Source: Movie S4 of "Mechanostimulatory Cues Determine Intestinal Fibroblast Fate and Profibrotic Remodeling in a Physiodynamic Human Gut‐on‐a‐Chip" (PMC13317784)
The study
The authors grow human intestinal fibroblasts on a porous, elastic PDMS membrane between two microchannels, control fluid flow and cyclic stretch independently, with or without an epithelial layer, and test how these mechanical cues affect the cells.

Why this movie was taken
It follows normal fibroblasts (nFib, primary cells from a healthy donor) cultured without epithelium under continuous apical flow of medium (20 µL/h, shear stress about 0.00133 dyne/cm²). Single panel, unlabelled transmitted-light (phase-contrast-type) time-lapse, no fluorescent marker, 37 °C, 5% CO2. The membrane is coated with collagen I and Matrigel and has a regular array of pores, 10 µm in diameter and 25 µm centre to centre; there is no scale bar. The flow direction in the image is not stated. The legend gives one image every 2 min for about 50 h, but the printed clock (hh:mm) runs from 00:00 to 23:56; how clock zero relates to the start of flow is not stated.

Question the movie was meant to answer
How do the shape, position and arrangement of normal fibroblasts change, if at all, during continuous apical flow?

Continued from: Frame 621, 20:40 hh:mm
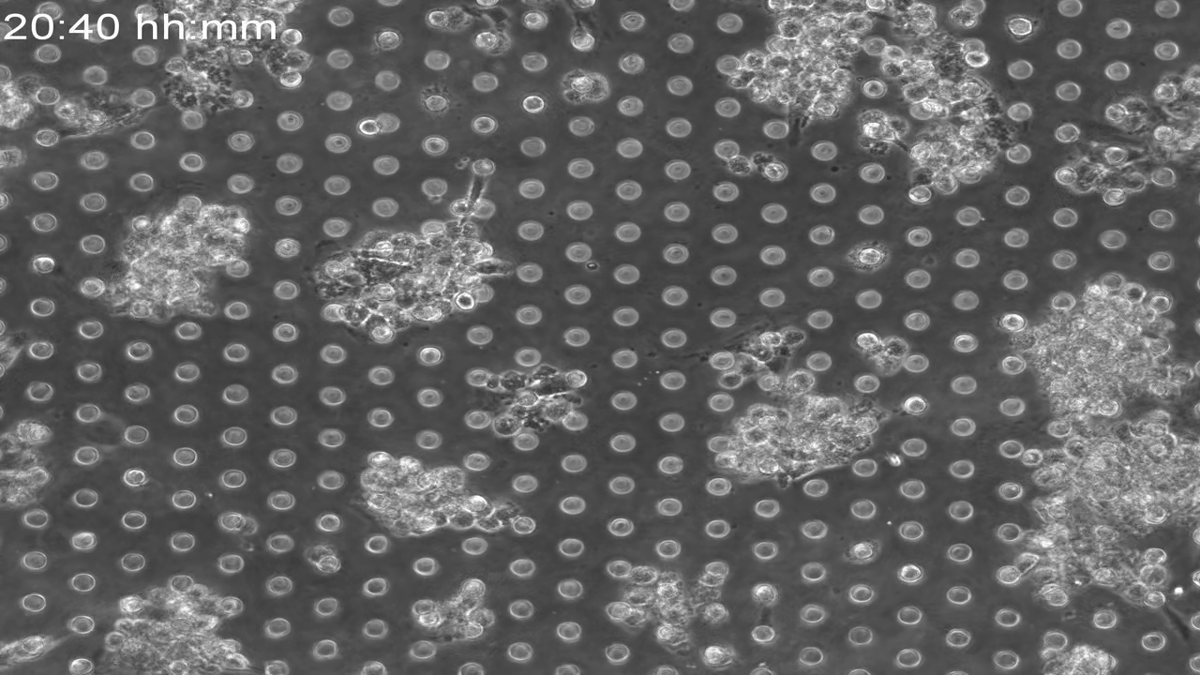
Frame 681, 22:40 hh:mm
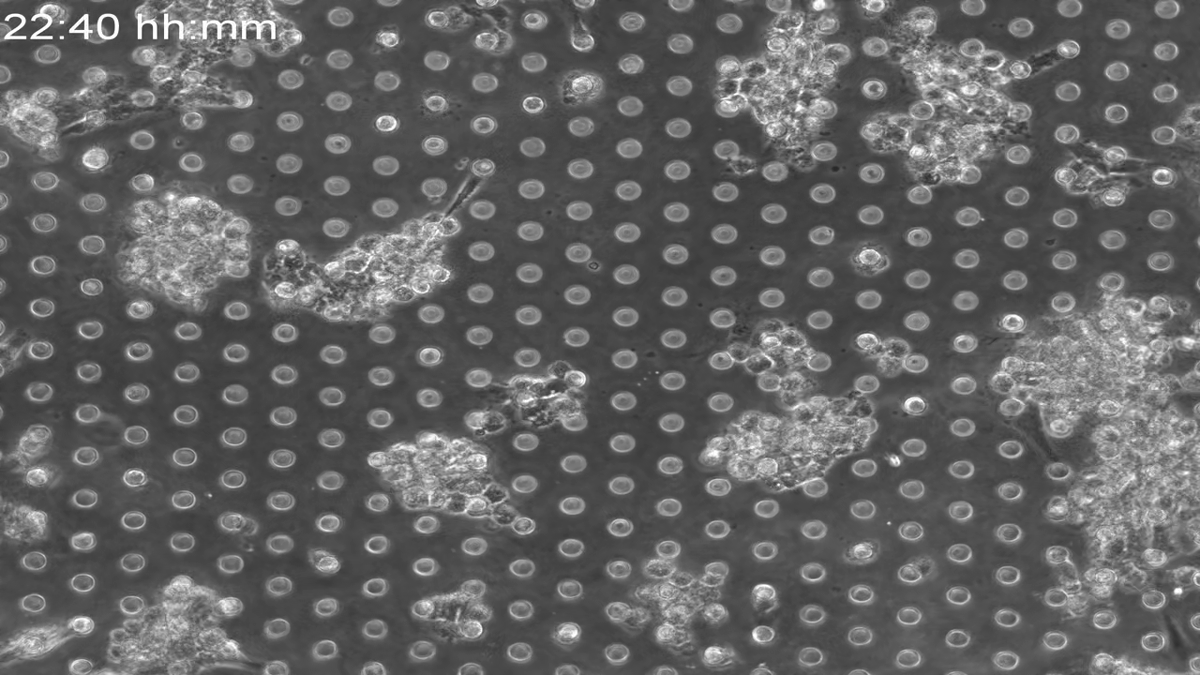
The fibroblasts are still building load-bearing processes while their islands divide and shift. The right-hand island and lower group are broadly joined at 21:40, but a notch opens from 22:00. A straight strand spans it by 22:20; by 22:40 a dark process runs from the upper mass to a pore there, while the lower group has drawn inward. Elongated cells probably stay gripped as neighbours retract, so the broadened neck was only partly stable.

The upper-left band loses its flank on the strand side and shifts about one pore spacing toward the large left island, nearly meeting it by 22:40. Its strand holds the same pore throughout, so an enduring anchor does not always draw the mass inward, qualifying the firmer-anchor idea. The upper-right cluster opens a gap from about 21:12 and is split into two by about 21:40, and one half extends a process to a pore by 22:40. The fine process above the central island is gone. No shared alignment appears; flow's role remains unresolved.

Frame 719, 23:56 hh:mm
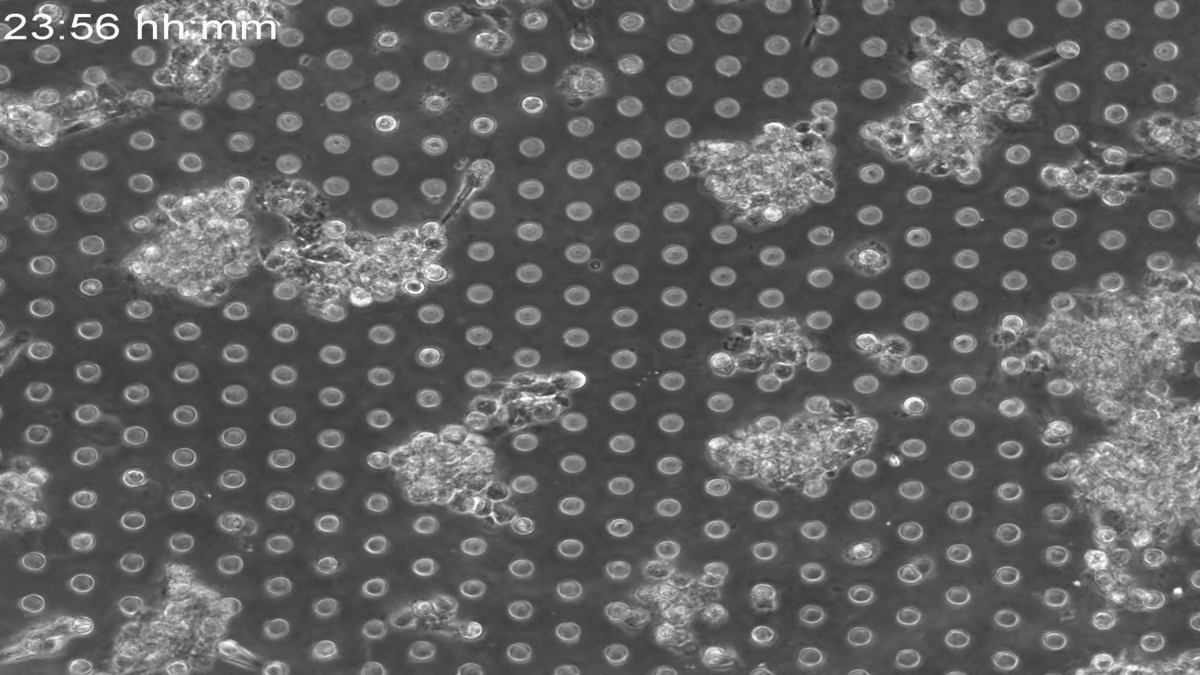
The fibroblasts end the recording as they have behaved throughout, gripping through a few strained processes, recoiling when these fail and joining whatever they touch. One half of the split upper-right cluster stretches a straight strand away from its bulk by 23:28. It holds at 23:44, but by 23:56 the cluster has snapped back into a compact body, leaving a tapered remnant behind, probably a still-adherent cell or torn process. The right-hand island's dark process holds through 23:28, then is lost as that margin retracts, leaving small cell groups at the pores, so it was another temporary load-bearing link.

The upper-left band meets the large left island by 22:52, and a dark, granular group fills their junction by 23:56, while the band's strand keeps its pore. The central island separates from the small group above it by about 23:04.

Over nearly 24 hours, clusters reshape without lasting shared alignment or sustained common drift. Tension and contact explain this best; a flow effect needs a static control.

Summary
Fibroblasts grip coated membrane through focal adhesions, pull on it with actomyosin, and hold one another by cell–cell contacts. Here tension repeatedly seemed to exceed grip. At 00:00 the cells formed ragged, partly flat islands with a few long processes. By 02:40 the islands had tightened into angular shapes. From about 02:56 to 05:08 tips let go and recoiled inward, the central one by about 24 µm in four minutes, island after island, and many cells rounded up. Cell-covered area was lowest near 04:00 (roughly 28% of the field, against about 33% at 00:24), recovered partly as rounded cells loosened, and ended near 26%; focus shifts make these values approximate. By 05:56 most islands were compact clusters, though some groups stayed extended.

The clusters then kept reorganising. They split at thin links (06:40), fused with neighbours (07:32–09:56), broke and rebuilt bridges (10:24–11:20), and shifted in jumps as anchors failed (08:20–08:24). Individual cells sometimes re-spread, usually briefly. By 23:56 dense islands remained, some merged, with a few strained processes at their edges. The mechanism is inferred, because neither force nor adhesion was measured.

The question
The movie answers this partly. It clearly shows change during the recording. Ragged islands with stretched cells (00:00) become compact clusters of rounded cells (05:56), which then move locally, split and merge (09:56, 16:04) and remain clustered at 23:56. No lasting common alignment appears; island long axes kept turning. Net displacement of trackable cell texture was only about 20 µm in 24 hours, under a tenth of the path travelled, so there was no strong sustained drift.

It does not show that flow causes the clustering. There is no static control, the flow direction and onset are unstated, and weak adhesion, stress or altered delivery of soluble factors could contribute. In a companion movie at the same flow (Movie S3), fibroblasts stayed largely spread for most of the 24-hour clock and gathered into dense clusters only late, so flow of this strength does not by itself produce clustering on a fixed schedule. In both movies the clock and the legend disagree on duration, so rates are uncertain.

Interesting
First, the fibroblasts cluster as if cohesion and contractility outweigh adhesion to the membrane. Collagen merely adsorbed on PDMS is known to let stromal cells draw into clusters and detach in longer cultures (PMC4673458), so a failing coat is a serious alternative to a flow response. In other work, fibroblast clustering can trigger inflammatory activation (nemosis), but COX-2 induction differs between fibroblast strains (PMC2730537). I am confident of the clustering but not of its cause or of activation. Static controls, a blebbistatin treatment, covalently bound or denser matrix, and staining for residual collagen, COX-2 and viability would test this.

Second, tips and processes often hold at pores before recoiling, and one strand kept its pore for more than four hours. Pore rims may concentrate adhesion, but about half of the solid membrane lies within 5 µm of a rim, so the association may be chance. I am unsure of it. Paxillin imaging and traction measurements on porous and pore-free membranes would test it.

Third, elongated, dark cells or processes bridge clusters of rounded cells and seem to bear load, as at 10:52–11:20, 18:24–18:56 and 22:40. They could be a distinct subpopulation or a passing state, since some rounded cells re-spread. I am unsure which. Sparse labelling with tracking, followed by α-SMA staining and laser cutting of strands, would help.

